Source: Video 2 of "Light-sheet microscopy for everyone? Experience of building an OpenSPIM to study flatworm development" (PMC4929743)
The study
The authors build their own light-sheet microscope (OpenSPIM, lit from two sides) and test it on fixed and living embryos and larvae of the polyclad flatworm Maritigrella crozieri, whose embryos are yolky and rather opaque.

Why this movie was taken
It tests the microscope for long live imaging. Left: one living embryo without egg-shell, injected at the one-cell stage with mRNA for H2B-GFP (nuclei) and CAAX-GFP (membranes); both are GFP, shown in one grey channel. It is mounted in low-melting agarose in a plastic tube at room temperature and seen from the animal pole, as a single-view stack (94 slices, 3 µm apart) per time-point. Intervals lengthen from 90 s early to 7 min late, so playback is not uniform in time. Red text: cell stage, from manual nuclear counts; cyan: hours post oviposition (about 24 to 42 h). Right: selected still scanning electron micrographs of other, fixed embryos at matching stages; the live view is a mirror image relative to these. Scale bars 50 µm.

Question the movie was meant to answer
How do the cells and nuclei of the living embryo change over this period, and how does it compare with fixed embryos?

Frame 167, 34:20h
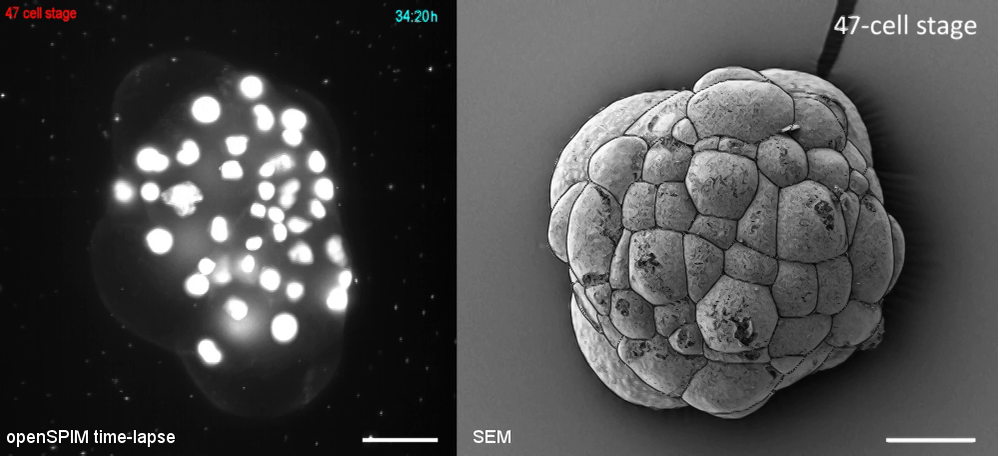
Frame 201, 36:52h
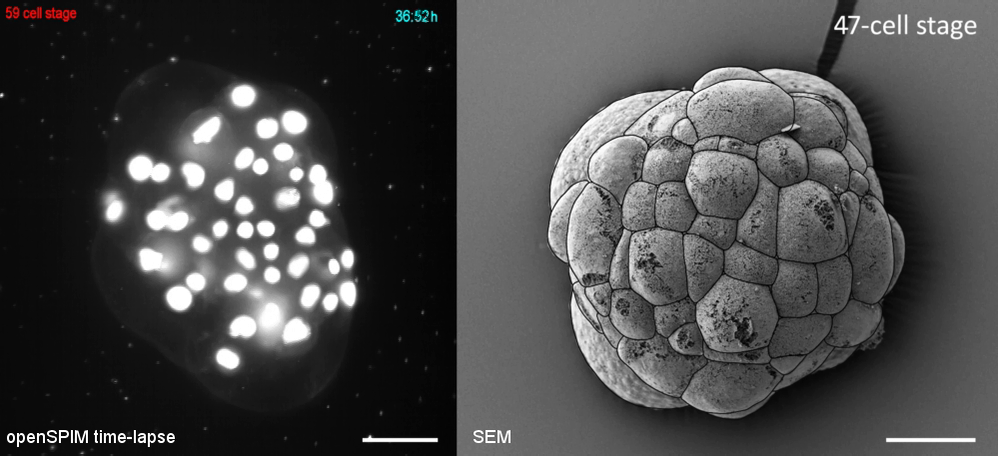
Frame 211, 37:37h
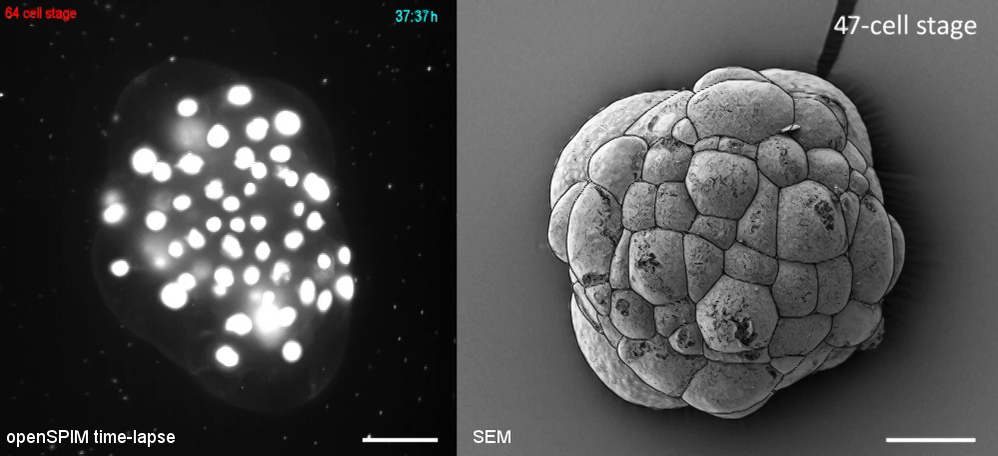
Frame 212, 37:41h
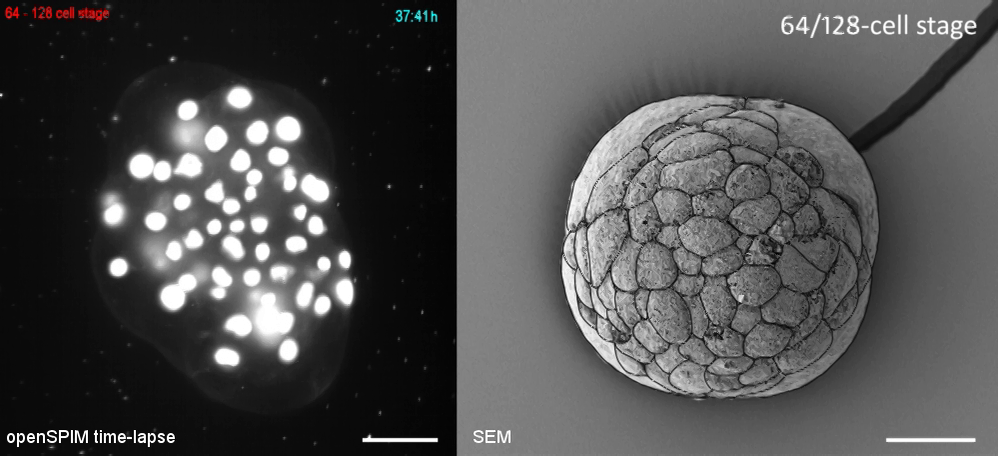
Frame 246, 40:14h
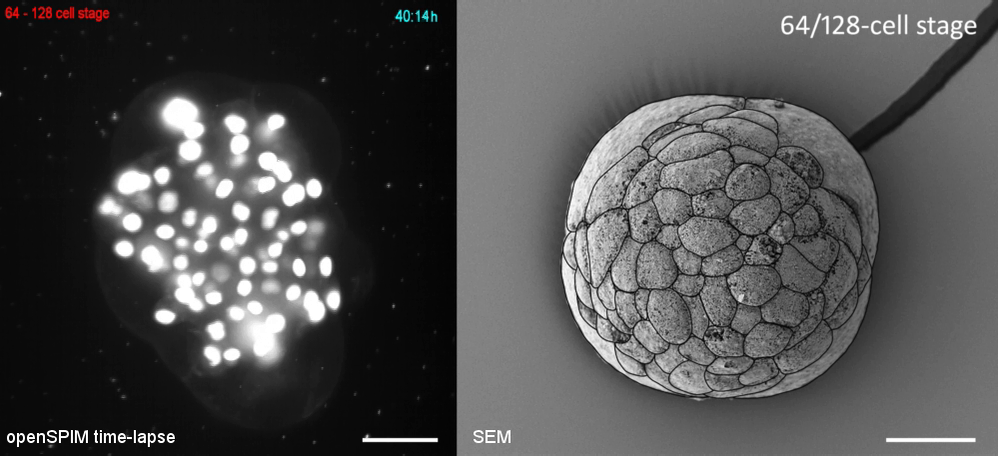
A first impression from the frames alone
About four large deep nuclei come into view one after another at separate places on the margin. Seen: a broad blur brightens at one margin from 34:20 to 35:22 h, and fainter patches appear on a flank from about 35:13 h. Another becomes clear by 37:32 h and ends as a nucleus about 20 µm across, and a fourth is faint at 38:40 h and broad and mottled by 41:30 h. Each lies beside or beneath one of the large outer cells. Established: the large yolky fourth-quartet cells (4a-4d) form vegetally in this species, with reported nuclear movement toward the vegetal pole beforehand. Inference: these may be the four fourth-quartet nuclei rising at different times. A staggered return toward the animal side, and what drives it, is not explained by the background. Rolling, focus or continued H2B-GFP import could also make deep nuclei brighten in turn.

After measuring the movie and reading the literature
Blurred deep nuclei come into view in turn
In one live flatworm embryo, blurred deep patches appear at different times at four places on the edge of the small-cell cap, but only two of the four end as distinct nuclei; they are probably nuclei of the big yolk cells coming back up after dividing at the bottom, although the movie itself has no depth to prove a rise.

What is missing comes first: the movie is a projection with no depth, cells are not traced, and nothing is perturbed. A rise, its timing and its cause therefore cannot be shown here.

Polyclad embryos make an odd fourth quartet. The nuclei of the four big cells sink to the vegetal pole and divide, leaving four tiny cells below and four large yolky cells (4a-4d). The descent is published for this species. Does this movie show the nuclei coming back?

Broad patches do appear at all four named sites, but only two of four become distinct nuclei. The upper-left one is best: background until about 36 h, a 49 µm blur at 37:05 that sharpens to 26 µm, moves outward by 24 µm from the outline's centroid (15 µm from the centroid of nuclei) and ends as a round body about 20 µm across, twice the median bright object. The upper-right one goes from faint blur to a mottled, lobed body by 41:30. The bottom patch starts before 34 h, earlier than first reported, and brightens without sharpening. The left patch stays a haze. Both are partly covered by micromere nuclei, and a fifth faint body exists on the right.

Global changes do not explain this. Cytoplasm and surface-nucleus sharpness show no matching trend, the central cap rises only in the last frames, and opposite sides both brighten, unlike a rigid roll.

The paper's other movie supplies depth, in one fixed embryo per stage. Followed through the rotation, four macromere nuclei lie near mid-height at 18 cells and five bodies lie at 0.65-0.74 of the height at 33 cells. At 48 cells none is found at 0.60-0.80, although the tiny vegetal nuclei below are detected. So the large-cell nuclei seem to have left the deep zone. Against this, I could not identify four returned nuclei above it: only two full tracks appear in the lowest band at 48 cells.

This also limits the stagger. The live embryo has 47 cells at 34:20, so the rise may be largely over before the two clear nuclei appear. Differences in overlying yolk, sideways shift or GFP import could set the order. I claim a visibility order in one embryo, and no more.

The source paper mentions only the downward shift; Fig. 7 and Additional file 2 carry the evidence without comment. The nearest paper, from 2019, follows 4d from the animal side, which implies its return. What remains new is small: the other yolk-cell nuclei, and when each comes into view. The original 94-slice stacks could settle it.

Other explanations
1. Uncovering or sideways shift rather than a rise during these hours (about 40% as a main cause of the stagger). For: the fixed 48-cell model has already lost its deep nuclei, and the live embryo is labelled 47 cells at 34:20, before P3 and P4 appear; P3 appears as the large nucleus above it divides and moves (frames 196-206). Against: P3 sharpens as well as brightens, but less overlying yolk after an outward shift could do this too.
2. Continued H2B-GFP import at fixed depth (about 15% alone, likely contributor). For: P1 brightens without sharpening. Against: P3's sharpening and outward motion.
3. Overlapping or ingressed micromere nuclei (P1 about 30%, P2 about 40%, P3 under 5%, P4 about 15%). For: visible overlap in P1 and P2, lobed P4, a fifth deep body. Against: P3 is one round body.
4. Roll, drift or focus (about 10%). Against: bottom, left and top patches all brighten; edge widths have no trend; P3 still moves outward relative to outline and nuclei. Non-rigid shape change is not excluded.
5. P4's mottling as 4d entering division (about 35%). Condensation seen only in 4d is reported, but no division occurs before the end; a lobed nucleus or overlap remains possible.

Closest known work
Nearest: PMC6588950 (opened; its figures and movies not seen). Same species and laboratory: nuclei of 3A-3D move to the vegetal pole, meet and divide into large 4a-4d and tiny 4A-4D; later 4d is followed, with condensation seen only in 4d in an animal view. That already implies a return for 4d. Left as new: at most a description of return for the other yolk-cell nuclei, and of the times they become visible.
PMC2876153 (opened): cell sizes, 4d division at 33 hpo; no nuclear movement in passages read.
PMC3379954 (opened): review; 4a-4c stop dividing; no return in passages read.
PMC4124852 (opened): nothing on it in passages read.
Surface 1907 and van den Biggelaar, cited in PMC6588950, could not be read and may describe it.

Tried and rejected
Morphological opening: good for P3, usable for P1, failed for P2 (locked onto surface nuclei), replaced by box medians. P3 approach to the outline (68 to 28 µm) overstated the motion because of local outline shape; replaced by distance from centroids, a gain of 24 or 15 µm. Linking the transient central glow of frames 128-138 (75 to 108 and back) to the four patches: it fades without a trackable split, so no continuity is claimed. Counting four risen nuclei in the 48- and 80-cell models: failed, too few full tracks. Near-duplicate frames occur only at 2-6.

